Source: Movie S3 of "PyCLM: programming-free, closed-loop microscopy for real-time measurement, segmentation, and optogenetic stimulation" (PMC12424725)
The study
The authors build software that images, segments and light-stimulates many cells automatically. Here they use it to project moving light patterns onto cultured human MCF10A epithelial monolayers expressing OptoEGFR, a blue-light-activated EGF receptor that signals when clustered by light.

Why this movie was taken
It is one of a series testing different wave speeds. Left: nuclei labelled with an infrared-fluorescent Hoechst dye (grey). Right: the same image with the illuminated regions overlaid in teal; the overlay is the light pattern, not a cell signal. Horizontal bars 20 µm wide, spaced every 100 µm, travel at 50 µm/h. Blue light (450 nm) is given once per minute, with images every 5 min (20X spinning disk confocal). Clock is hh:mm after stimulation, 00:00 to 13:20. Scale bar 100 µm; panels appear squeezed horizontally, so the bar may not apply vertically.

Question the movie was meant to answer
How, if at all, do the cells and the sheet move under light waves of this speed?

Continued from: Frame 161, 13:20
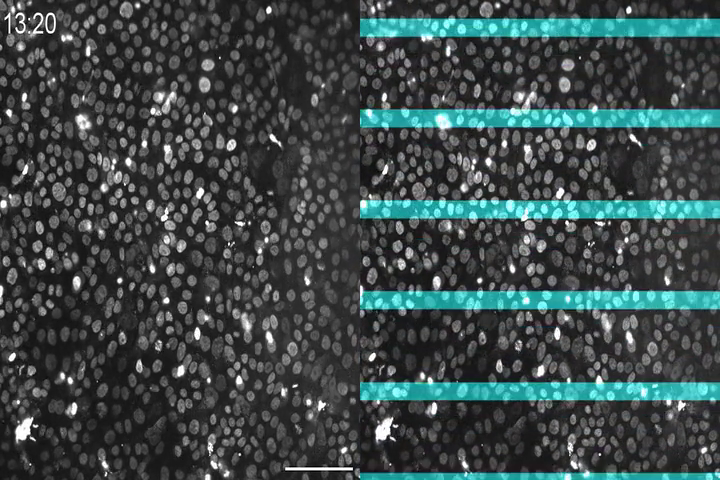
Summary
MCF10A cells are coupled to their neighbours and substrate. OptoEGFR lets light activate a receptor that normally feeds Ras–ERK and PI3K; signalling itself is unseen here. Each row receives six to seven pulses of about 24 min. With every pulse, nuclei ahead of a bar move back toward it and nuclei behind follow it, at about 1.5 µm/h each way, so cells converge on the light and then relax. The two phases cancel, and the sheet hardly travels. Local rearrangement slows as nuclei accumulate: a typical nucleus moves about 6 µm in the first 100 min and about 2 µm per 100 min after 05:00, while detected nuclei rise from about 590 to 790. At least 190 mitoses occur, about 30 per hour between 02:00 and 04:00, fewer than 5 per hour around 10:00, and a small rise near 12:10. A few cells die. A multinucleate cell condenses all its nuclei together at 06:30 and keeps bright lumps to the end. The dark space beside old fragments at 07:40 is a cell dividing there.

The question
At 50 µm/h the sheet responds but does not migrate. The average shift is about 3 µm with the wave before 01:40, partly perhaps settling, and under half a micrometre afterwards. The convergence is about a micrometre per cycle and matches the wave's spacing, period and direction; motion across the wave shows no such pattern. It persists to 13:20, so receptor adaptation is an unlikely explanation for the missing transport. In the companion 12 µm/h movie, at similar starting density, nuclei drift about 58 µm with the wave in the same time. Light therefore attracts cells, and the fast wave probably passes before they can follow. One movie at each speed leaves differences between cultures possible, and an unlit control is missing.

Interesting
1. The pull begins before light arrives: cells 15–45 µm ahead of a bar already move back toward it. Lit neighbours may pull on them through junctions, or cells may polarise toward the light. I am sure of the motion, unsure of the cause. Image traction and ERK around a bar, with E-cadherin or myosin blocked.

2. Slightly more mitoses first become visible ahead of a bar than behind it, about three in five, one to two hours after the last pulse. A delayed EGFR effect on G2 exit is possible, as is chance clustering of related cells. Confidence is low. Score mitoses against pulses with a FUCCI reporter, a MEK inhibitor and no light.

3. One cell holds a plate for about 100 min (09:10–10:50) and then fades without a clear anaphase, and the multinucleate cell condenses without dividing. Sustained spindle checkpoint and failed mitosis could explain them. I am sure of the persistence, unsure of the causes. Image tubulin, cyclin B and caspase activity, varying light and Hoechst-dye dose.

